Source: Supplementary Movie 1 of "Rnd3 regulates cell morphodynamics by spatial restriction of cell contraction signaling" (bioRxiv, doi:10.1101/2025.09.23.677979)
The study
The authors use fast light-based and chemical perturbations in human A431 cells, together with TIRF microscopy (which images the layer next to the glass), to test how the GTPases Rnd3, Rho and Rac1 affect one another.

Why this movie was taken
It tests crosstalk from Rnd3 to Rho. Endogenous Rnd3 was reduced by siRNA, and the cell expresses an siRNA-resistant mCherry-Zdk1-Rnd3. In the dark this is designed to be held on mitochondria by a LOV2 anchor (LOVTRAP); 445 nm light is meant to free it into the cytosol. Left panel, "Rnd3 perturbation": mCherry-Zdk1-Rnd3. Right panel, "Rho response": mCitrine-2xRBD, a sensor that binds active Rho, so more active Rho at the membrane should give a brighter signal. Both panels are grey-scale views of the same cell. One frame every 5 s; the clock runs from -02:30 to 08:10 min:s, with zero presumably the start of illumination; its duration is not stated. Scale bar 10 µm.

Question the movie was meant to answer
Does a rapid light-triggered change in available Rnd3 alter the Rho sensor signal in the cell attachment area, and if so in which direction and how fast?

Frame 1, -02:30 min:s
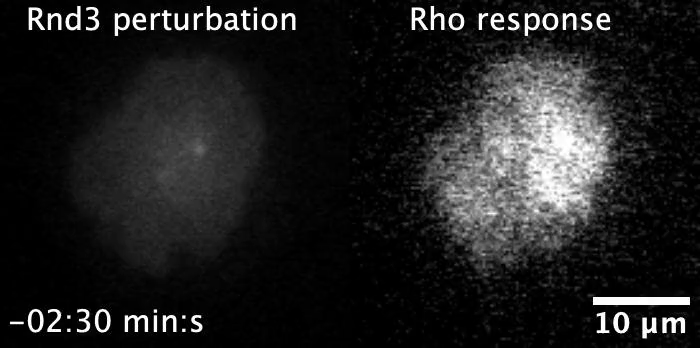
This A431 cell, a human epidermoid carcinoma line, sets contractility at its attached surface through Rho, which GEFs load with GTP and GAPs switch off; active Rho drives actomyosin through ROCK and formins. From other work, Rnd3 is an atypical GTPase that stays GTP-bound, so its influence depends on amount and location rather than cycling. At the plasma membrane it can engage p190RhoGAP and so lower Rho activity, and it can also inhibit ROCK1. Here siRNA has reduced the native protein, and the replacement Rnd3 should be tethered to mitochondria until light loosens the Zdk1–LOV2 bond. The test is whether Rnd3 suddenly reaching the membrane changes active Rho.

The cell is in its dark baseline, 2.5 minutes before time zero. Little Rnd3 lies near the glass: mCherry is dim and diffuse across the roughly 20 µm footprint, with one small spot that may be a mitochondrion or vesicle close to the membrane. That fits sequestration, though some leak is possible. The Rho sensor is already strong and uneven, brightest on one side of the attachment area. This suggests substantial basal Rho activity, as expected with Rnd3 withheld, but closer membrane contact or more local sensor could also brighten that side.

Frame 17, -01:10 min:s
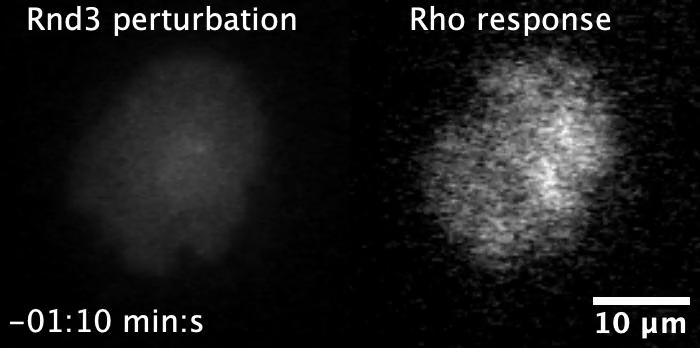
The cell is still in its dark baseline, and its Rho sensor signal sinks before any intended Rnd3 release and then levels off. The 2xRBD signal loses about a fifth of its strength by -01:45, on both sides of the attachment area, and after that only wavers at 75 to 85% of its starting level. The broad bright region on one side has thinned to smaller patches that shift between frames without spreading as a wave. That side stays the strongest, so the asymmetry in Rho activity, or in membrane contact, lasts beyond a minute.

Rnd3 probably does not drive this decline: mCherry stays dim and diffuse near the glass, drifting up by only a few percent. Its main spot fades in place, as if a mitochondrion or vesicle moved slightly out of the TIRF layer, though slight defocus would do the same. The early sensor loss could be mCitrine bleaching, focus settling or real settling of basal Rho activity; these frames cannot separate them, but its levelling off argues against bleaching that continues at a steady rate. A Rnd3 effect after time zero must therefore fall clearly outside this later scatter and hold in several parts of the cell.

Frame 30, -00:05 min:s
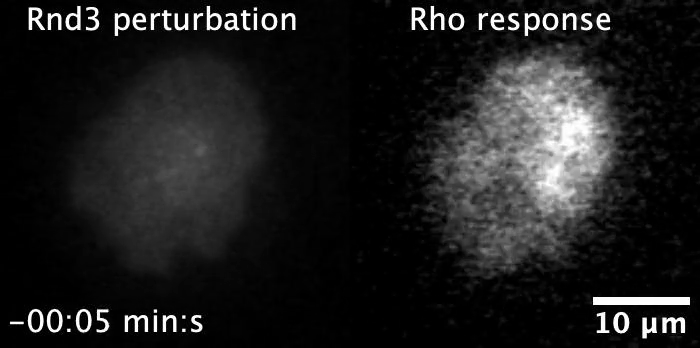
Rho activity at the attached surface probably rises locally by itself, before any intended Rnd3 release. On the already stronger side, mainly in the half away from the notch in the cell margin, the 2xRBD sensor recovers in patches until about -00:40, eases, and from roughly -00:25 builds into a broad bright zone that persists to -00:05. That half ends nearly 40% brighter than at -01:10, while the opposite side stays weak and flat. Bleaching cannot restore signal, and a focus shift should affect the whole footprint, so local Rho activation fits best, although closer membrane contact on that side remains possible. In U2OS cells, Rho amplifies itself through GEF-H1 and is later damped by myosin, giving pulses over minutes (PMC7710677); something similar may operate here.

Rnd3 stays dim near the glass and its small spot persists, so no release is visible that could explain the rise. Rho therefore fluctuates locally, but the signal averaged over the whole footprint varies by only about 8% either way. A Rnd3 effect should exceed that and reach the quiet side too.

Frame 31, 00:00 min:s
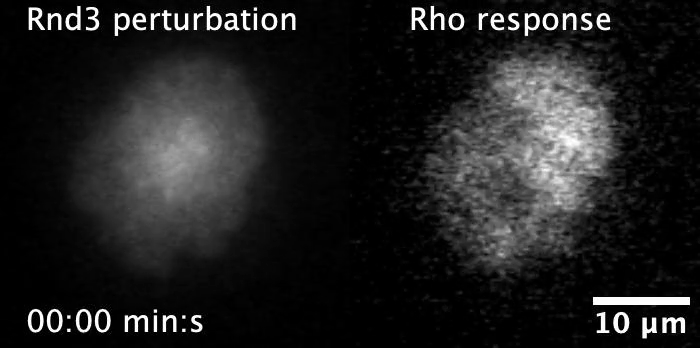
Rnd3 has probably just come off its mitochondrial anchors. Within one 5 s interval mCherry near the glass rises abruptly, far beyond any baseline fluctuation, and most strongly under the cell centre, while the margins gain little. From other work, blue light unfolds the LOV2 Jα helix and frees Zdk1 within about a second, so this speed fits release followed by diffusion. The diffuse central rise, which swallows the earlier small spot, suggests freed protein spreading from mitochondria in the thick cell body, with little yet at the peripheral membrane. The 445 nm light itself could also add signal, through stray excitation or deeper illumination, so persistence of the rise will be informative.

Active Rho falls slightly: the bright 2xRBD zone weakens and looks grainier, but keeps its place on the same side. This is the direction expected if Rnd3 recruits p190RhoGAP, yet one frame of dimming is still within the spontaneous swings seen before.

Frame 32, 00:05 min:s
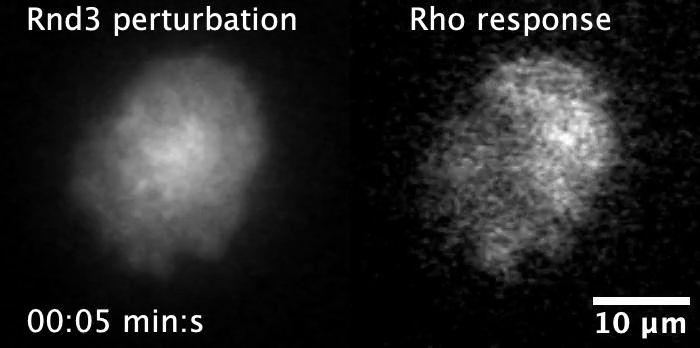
Rnd3 keeps accumulating near the glass and now reaches more of the attached surface, as expected if freed protein is diffusing out from the mitochondria. mCherry is about 2.4 times its dark level, roughly half of the way up from 5 s before when it was a quarter higher under the same scale of release, and the margins have doubled, so the footprint's outline is clearer. A fixed leak of 445 nm light would probably give one step and then a plateau, so this second rise favours real release, although a longer light exposure in this frame could mimic it. The signal is also mottled rather than smooth. Rnd3 is farnesylated, so some may already be docking on the basal membrane or nearby endomembranes, but a cytosolic pool shaped by organelles would look similar.

Active Rho may be starting to fall where Rnd3 arrived first. Under the cell centre the 2xRBD signal drops again, to just below anything seen there during the later baseline, and the quiet side slips slightly too. The bright zone thins and narrows but holds near the outer margin of the favoured side, and a smaller patch persists at the edge nearby. Averaged over the footprint the loss is still within baseline scatter, so GTP hydrolysis through recruited p190RhoGAP could just be beginning.

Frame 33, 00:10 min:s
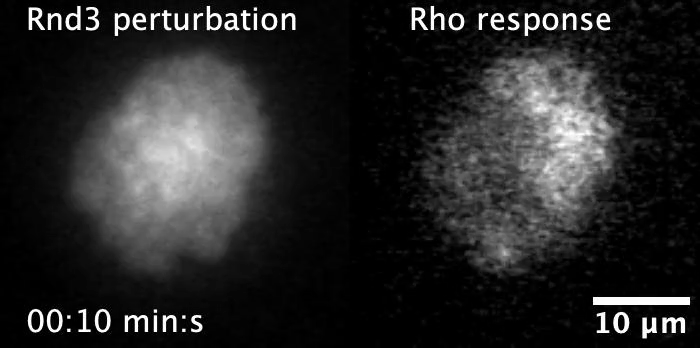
Rnd3 is still building up near the glass and evening out across the attached surface. mCherry rises for a third frame in a row. The margins and the area around the cell centre gain clearly, so the signal is less concentrated under the centre and the cell outline is sharper. LOV2 itself opens far faster than this, so the slower filling over 10 s probably reflects continued unbinding under the light, diffusion and perhaps docking of farnesylated Rnd3 on the basal membrane. The patchiness persists, so organelles excluding or holding Rnd3 remain possible.

Active Rho is being lost unevenly. Under the cell centre, where Rnd3 rose first, the 2xRBD signal has now dropped by about a quarter since -00:05, and the quiet side is also lower. The zone toward the outer margin of the favoured side holds its strength and looks sharper against the dimmer surroundings, extending further along that side. Either local GEF activity there resists inactivation longer, or too little Rnd3 is yet engaged at that part of the membrane. The footprint average is only at the lower edge of its baseline range, so the fall is likely but not yet beyond doubt.

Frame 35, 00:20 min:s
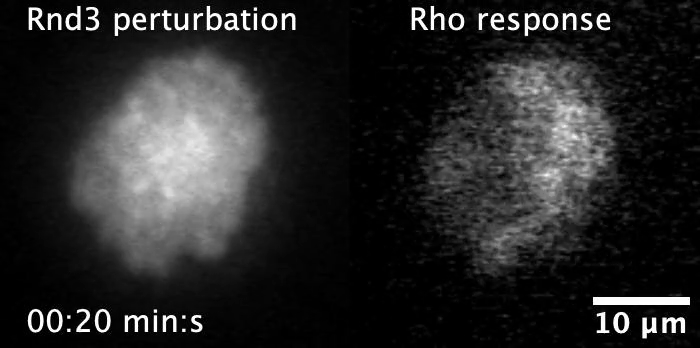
Active Rho drops across the whole attached surface at 00:15, within 15 s of Rnd3 release, and stays down at 00:20. The 2xRBD signal loses about 15% in that one frame and is now roughly 30% below its level just before the light, outside anything in the dark baseline. The favoured side, the cell centre and the quiet side all fall, so this is not simply one Rho patch fading. The direction and reach fit Rnd3 recruiting p190RhoGAP over the membrane it has just filled, though the GAP is not imaged. The footprint keeps its outline and mCherry does not fall, so detachment or lost focus is an unlikely cause; a direct effect of 445 nm light on mCitrine cannot be excluded from this cell alone.

Rnd3 is still rising, mostly toward the margins, and has made nearly four fifths of its eventual-looking, already slowing climb, so release is approaching balance with rebinding. At 00:20 the remaining 2xRBD signal forms a narrow band joining the favoured zone to the small edge patch, just inside the notch in the cell margin. Local GEF activity there may resist inactivation, or a ridge of membrane may lie closer to the glass.

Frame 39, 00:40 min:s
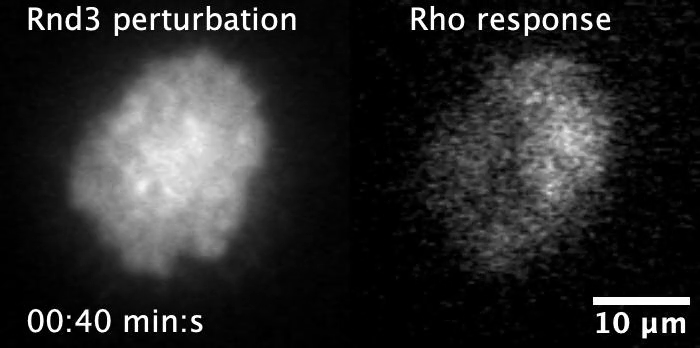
Active Rho finishes most of its fall and settles about a third below its level just before the light. The 2xRBD signal slips a little further, reaching this low by 00:35, and both the favoured side and the quiet side are reduced by similar fractions. The total loss is far larger than the baseline swings of the footprint average, so inhibition by freed Rnd3 is now the simplest reading. Half of the fall took about 12 s, only several seconds behind Rnd3's own rise, which is fast enough for GAP-driven GTP hydrolysis on existing active Rho.

The favoured side still keeps its lead: the main zone brightens at 00:25, contracts at 00:30, weakens at 00:35 and partly recovers by 00:40. Local GEFs therefore probably continue to load Rho there against the stronger brake. The band inside the notch breaks up by 00:25 and the edge patch then fades, so that band was a brief local pulse or contact rather than a stable membrane ridge.

Rnd3 gains about another 13% in these 20 s, most of all at the margins, and its mottling sharpens. This could reflect slow docking on basal membrane or endomembranes after the fast release.

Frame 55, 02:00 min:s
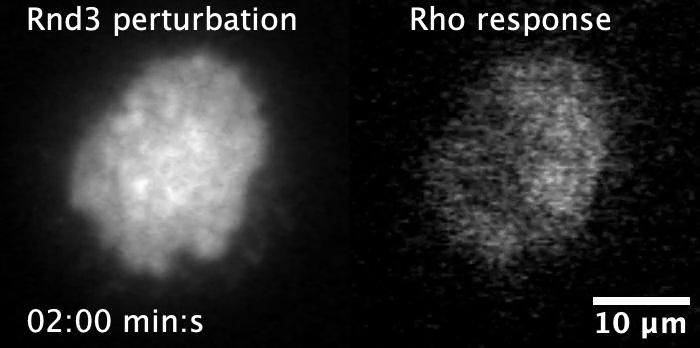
Rho activity holds at its lowered level while Rnd3 completes its rise and stays high. The 2xRBD signal averaged over the footprint does not change further, so the cell has reached a new balance rather than a progressive shutdown. Within it the pattern evens out: the favoured zone breaks into shifting patches by 00:55, while the quiet side, especially near the edge patch, brightens slightly between about 01:05 and 01:30. The favoured side nevertheless remains nearly twice as strong as the quiet side, and by 02:00 its signal sits mostly in the half nearer the notch. A p190RhoGAP-dependent brake working against persistent GEF activity could produce this. A steady level over 80 s also argues against bleaching as the main reason that the sensor is low.

Rnd3 rises a little more to a plateau by about 01:00 to 01:15. Its brightest central patches stay nearly in place for over a minute, suggesting association with slow-moving organelles, or places where the cell lies closer to the glass. The footprint keeps its outline, so the Rho loss has not visibly altered spreading or adhesion.

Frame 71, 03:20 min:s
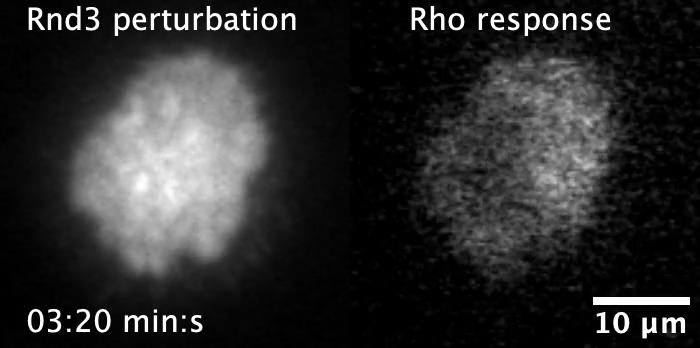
Rho on the favoured side keeps fluctuating around a lowered level and does not fall further, although Rnd3 has been high near the glass for over three minutes. The 2xRBD signal there strengthens at 02:15 and splits into two patches by 02:25. It is weaker and more even at 02:40, then recovers partly, ending at 03:20 slightly brighter than at 02:00 and more diffuse. Local GEFs can therefore still load Rho here. If Rnd3 recruits p190RhoGAP, the result looks like a stable balance with those GEFs. The slower, weaker side holds nearly steady, which argues against much bleaching over this interval.

Rnd3 stays at its plateau. One compact spot near the cell centre stands out clearly in the same place, perhaps Rnd3 held on an organelle or endomembrane, or a site of closer contact. The cell outline is essentially unchanged, so attachment shows no visible response. The Rho signal has stayed below its whole dark range throughout, and no swing comes near restoring it, so a lasting effect of released Rnd3 is more likely than one spontaneous dip, although this is still one cell.

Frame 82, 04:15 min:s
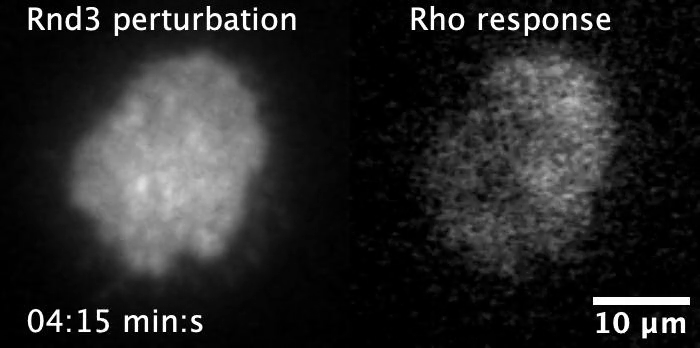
Rnd3 near the glass has probably started returning to its mitochondrial anchors. mCherry holds its plateau through 04:05, then is visibly lower by 04:15, with the cell centre losing most and the compact spot fading but staying in place. The footprint outline is unchanged, so the cell has probably not detached. Illumination may have just ended. From other work, LOV2 refolds in the dark over tens of seconds and recaptures Zdk1, so some freed Rnd3 would persist for a while, as seen here. Part of the drop could simply be lost 445 nm stray excitation, and slight defocus remains possible; a continuing decline would favour recapture.

Rho keeps pulsing on the favoured side. The 2xRBD signal gathers there into a tighter band around 03:50 to 04:05, while Rnd3 is still high, then spreads and shifts along that side by 04:15 without clear overall gain. These pulses therefore do not require Rnd3 withdrawal. If Rnd3 was restraining Rho, any rebound should follow its loss, but none is evident yet.

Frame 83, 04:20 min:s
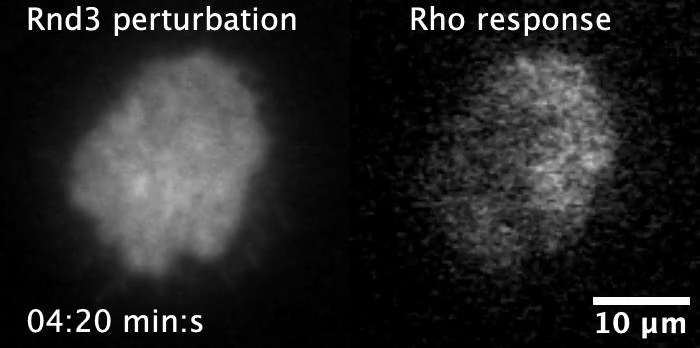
Rnd3 is probably being recaptured by its mitochondrial anchors. mCherry near the glass falls again within 5 s, across the whole attached surface, while the footprint stays the same. Loss of stray 445 nm light should give one step and then stop, so this second drop favours LOV2 refolding in the dark and rebinding of Zdk1. Much Rnd3 remains, as expected if recapture takes tens of seconds. The central patches flatten and the compact spot dims without moving, so Rnd3 on those organelles or membranes seems to exchange with the free pool; slight defocus could soften them too.

Active Rho has not risen yet. The 2xRBD signal shifts within the favoured side, brightening in patches toward the outer margin, but the average over that side and over the footprint stays where it was during the Rnd3 plateau, and the opposite side stays weak. If p190RhoGAP is restraining Rho, enough Rnd3 probably remains at the membrane to keep it engaged, so a rebound would be expected only after more Rnd3 is withdrawn.

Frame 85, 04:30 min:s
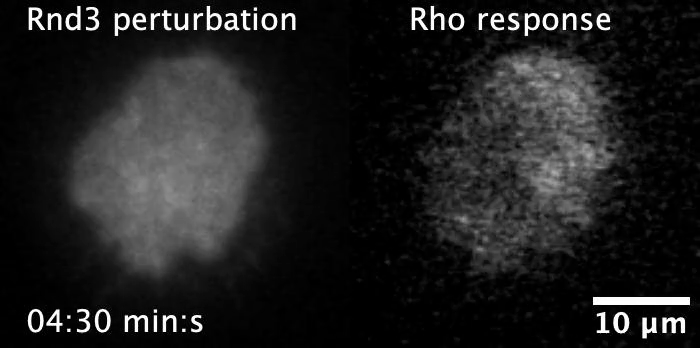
Rnd3 continues returning to its mitochondrial anchors, and this steady loss now strongly favours recapture over a one-step loss of stray 445 nm light. mCherry drops again at 04:25 and 04:30 over both the centre and margins, and more than half of the released signal is now gone. The compact spot fades roughly in step with its surroundings, so Rnd3 held there probably drains along with the free pool. The footprint stays the same and the Rho sensor does not fade in parallel, which makes detachment or defocus unlikely. Rnd3 is still well above its dark level, as expected while LOV2 refolds over tens of seconds.

Active Rho shows no rebound yet. The 2xRBD signal gathers into an inner patch on the favoured side at 04:25, then weakens to the low end of its range by 04:30. A small patch near the opposite margin brightens only at 04:30. Remaining Rnd3 may still support p190RhoGAP, or Rho may simply recover more slowly than Rnd3 leaves.

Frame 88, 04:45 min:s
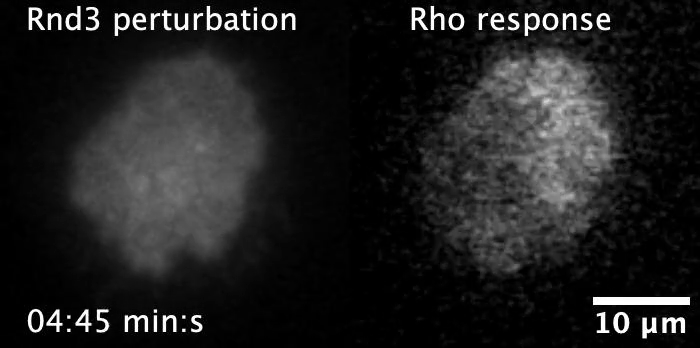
Active Rho is probably just beginning to rebound as mitochondria recapture Rnd3. At 04:35 and 04:40 the 2xRBD signal recovers from its 04:30 dip but stays within the range seen while Rnd3 was high; at 04:45 it rises above that range for the first time. The gain is on the favoured side: at 04:40 the sensor is strongest toward the end away from the notch, and by 04:45 it fills a broad band running back along that side. The opposite side has not yet gained, and the small patch near its margin at 04:30 does not persist.

Rnd3 near the glass keeps falling across the same footprint, with about 70% of the released signal gone, so closer attachment of the whole cell cannot explain the sensor rise. Less Rnd3 at the membrane could mean less p190RhoGAP engaged there, letting local GEFs reload Rho first where they were already active. The lag of 30 to 35 s after mCherry began dropping suggests that Rnd3 must fall well below its plateau before the brake loosens. A single frame above the range is still weak evidence, and the spontaneous build-up before time zero looked similar.

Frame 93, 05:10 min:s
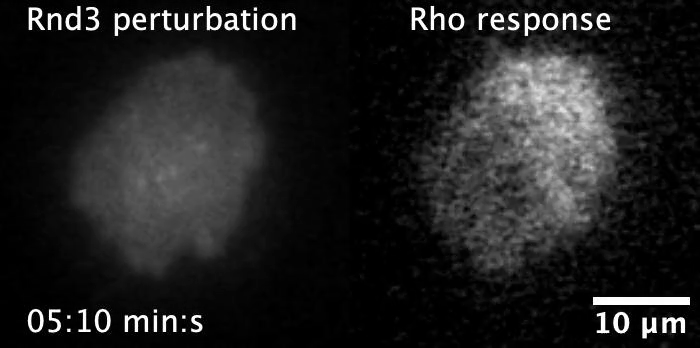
Rho activity is now rising steadily as Rnd3 continues returning to mitochondria, which strengthens the case for a rebound. The 2xRBD zone brightens further at 04:50 and 04:55, becoming a continuous band from the end away from the notch along that whole side, and every frame since 04:45 lies above the level seen while Rnd3 was high. By about 05:05 the whole-cell signal is a third above its value at 04:20. At 05:10 the band thins a little in the half nearer the notch.

The opposite side also recovers, leaving its plateau range from 05:00 and gaining roughly a third, compared with almost half on the favoured side. Rnd3 loss therefore probably lifts a brake over the whole attached surface, and the gain is largest, and seen first, where GEFs are already most active.

mCherry keeps sinking, but more slowly than at 04:15 to 04:30, as expected when recapture nears completion; small spots stand out again as the diffuse pool drains, perhaps mitochondria collecting Rnd3. The footprint is unchanged, so whole-cell spreading is an unlikely cause, although locally closer membrane contact or a long spontaneous rise cannot be excluded in one cell.

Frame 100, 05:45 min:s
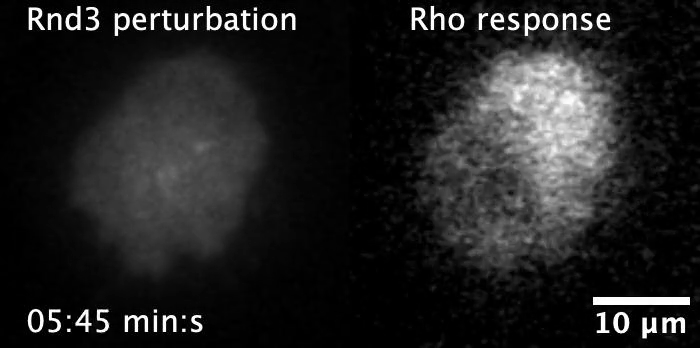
Rho continues to recover, and the whole footprint is now back near its level before the light. The 2xRBD signal dips briefly at 05:30, without collapsing, then strengthens to 05:45, when the favoured zone is broad and continuous and brightest toward the end away from the notch. The opposite side is still much weaker than this zone, but it too has regained its own pre-light strength. A brake that had lowered Rho everywhere by a similar fraction has therefore probably lifted everywhere, against GEFs that remain concentrated on one side. The half nearer the notch lags, still below its pre-light level. Rho's own positive feedback may help to sustain the brightest part.

mCherry sinks slowly over an unchanged footprint. The compact spot beneath the favoured side, already faintly visible as recapture proceeded, stands out more clearly to 05:45 as the diffuse pool falls. It lies where a spot was seen in the dark baseline, so it is probably a mitochondrion near the glass collecting Rnd3 again, although movement into the TIRF layer is possible. The rise has now lasted a minute and outdoes any fluctuation while Rnd3 was high, but a long spontaneous Rho episode remains an alternative in one cell.

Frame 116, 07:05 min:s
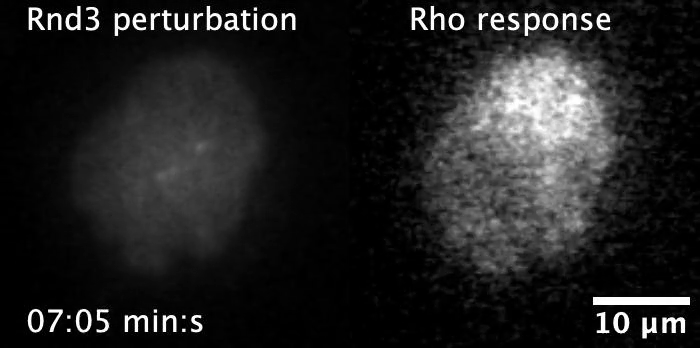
Rho remains highly active as Rnd3 settles back toward its sequestered state, and its strongest zone moves to the cell end away from the notch. The 2xRBD signal gathers there by 06:00 in a compact patch, clearest at 06:10, peaks overall by 06:20, and then spreads within that end without collapsing. It now reaches past the favoured side into the neighbouring part of the opposite side, where Rho exceeds its pre-light level. The half nearer the notch stays about level and below its pre-light strength, with a weaker streak by 07:05. Rho is thus restored, and locally more than restored, but in a different pattern. Lasting release from Rnd3-supported GAP activity fits the overall recovery; the new location probably reflects where GEFs and Rho's positive feedback are strongest, or spontaneous drift of the zone.

mCherry falls only slightly further, so recapture is nearly complete. The compact spot beneath the favoured side and a fainter elongated structure near the cell centre are both clear. Each lies where a counterpart was seen in the dark baseline, suggesting mitochondria holding Rnd3, though their sharpness varies with focus. The footprint barely changes, so higher Rho activity has not produced visible retraction.

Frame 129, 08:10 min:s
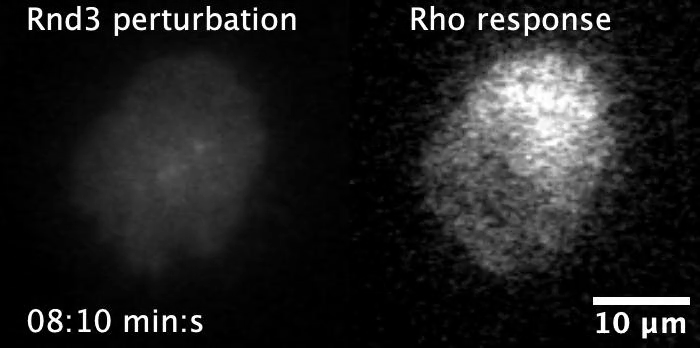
Rho stays active to the end of the movie, almost 3.5 minutes after the rebound began, while Rnd3 is again sequestered: only a few percent of the released mCherry signal remains near the glass. The 2xRBD signal at the end away from the notch shifts and flickers by several percent, without fading, about half as bright again as before the light. The favoured side's part nearest the notch weakens slightly and ends below its pre-light level. Local GEFs and Rho's positive feedback probably maintain the bright region.

The two mCherry structures stay in place, consistent with Rnd3 held on mitochondria. The footprint is stable, so sustained Rho activity still produces no visible retraction.

Across the movie, released Rnd3 is followed within about 15 s by a fall of roughly a third in Rho over the whole attached surface. The fall holds for four minutes and reverses after recapture, with the rise first clear about 35 s after Rnd3 starts to leave. This supports fast, reversible inhibition of Rho by Rnd3, possibly through p190RhoGAP, which is not imaged here. One cell without a light-only control or volume marker cannot exclude a direct effect of 445 nm light or spontaneous changes, particularly for the overshoot at one end.

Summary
In this A431 cell, Rho activity at the attached surface reflects GEF loading against GAP inactivation, and Rnd3 probably supports the inactivating side. In the dark, mCherry-Zdk1-Rnd3 is scarce near the glass and Rho is active mainly on one side. The 2xRBD signal sinks by about a fifth, levels off by -01:45, then partly rebuilds on that side by -00:05 without any Rnd3 change, so Rho fluctuates spontaneously. At 00:00 Rnd3 rises within one frame, spreads outward, is half-way up by 00:05 and reaches a plateau by about 01:00, nearly four times its dark level, as expected for release from mitochondria. Rho drops across the whole attached surface, leaves its dark range by 00:15 and settles about a third lower by 00:35. It stays there for four minutes without further loss. From about 04:10 Rnd3 falls progressively, consistent with LOV2 refolding and recapture. Rho climbs above its plateau from 04:45, regains its pre-light average by about 05:45, and ends slightly above it, strongest at the cell end away from the notch. The footprint barely changes, so these Rho changes produce no visible retraction or spreading.

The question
Answered for this cell: more available Rnd3 lowers the Rho signal, quickly and reversibly. Half of the Rho fall takes about 12 s, trailing Rnd3's rise by several seconds, and it may start under the cell centre, where Rnd3 arrives first. Every main region falls by roughly 20 to 35%, far beyond the baseline scatter of about 8% in the footprint average. Recovery is slower: Rnd3 is half gone by about 04:25, whereas Rho is half recovered by about 05:05. The frames at -00:05, 00:15, 00:35, 04:45 and 05:45 show this best. Recovery rules out simple bleaching. A light effect is less likely because a control signal in a companion A431 movie does not step when 445 nm light goes on or off, and control sensors changed very little under 445 nm light in earlier work (PMC10724141); neither tests this mCitrine sensor directly. One cell without a volume marker still leaves spontaneous change or altered contact possible, and p190RhoGAP is not imaged.

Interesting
Rho recovers in a different place: mid-side at -02:30, but at the end away from the notch at 08:10, about half as bright again as before the light, while the favoured side's part nearest the notch stays about 15% below. Temporary inhibition may let another GEF site win, or the zone may drift spontaneously. Confidence is moderate for the shift and low for its cause. Repeated light cycles with GEF imaging and unlit controls would test this.

Freed Rnd3 marks a compact site, clear from 00:40 to 04:15, that fades in proportion to the diffuse pool. It may be reversible docking on endomembrane, or simply closer contact or thicker cytoplasm. A different spot and a fainter elongated structure seen in the dark reappear in the same places from about 04:45 to 05:30, and are probably anchoring mitochondria. Confidence is moderate; organelle and volume markers with a farnesylation mutant would test it.

Rho keeps fluctuating while Rnd3 is high, but nothing like the pre-light build-up, nearly 40% in one half of the favoured side, occurs in those four minutes. Rnd3 may hold Rho below the level where its positive feedback can amplify it. Confidence is low, since large build-ups may be rare; pulse analysis in many cells, with p190RhoGAP or GEF-H1 depletion, would test it.

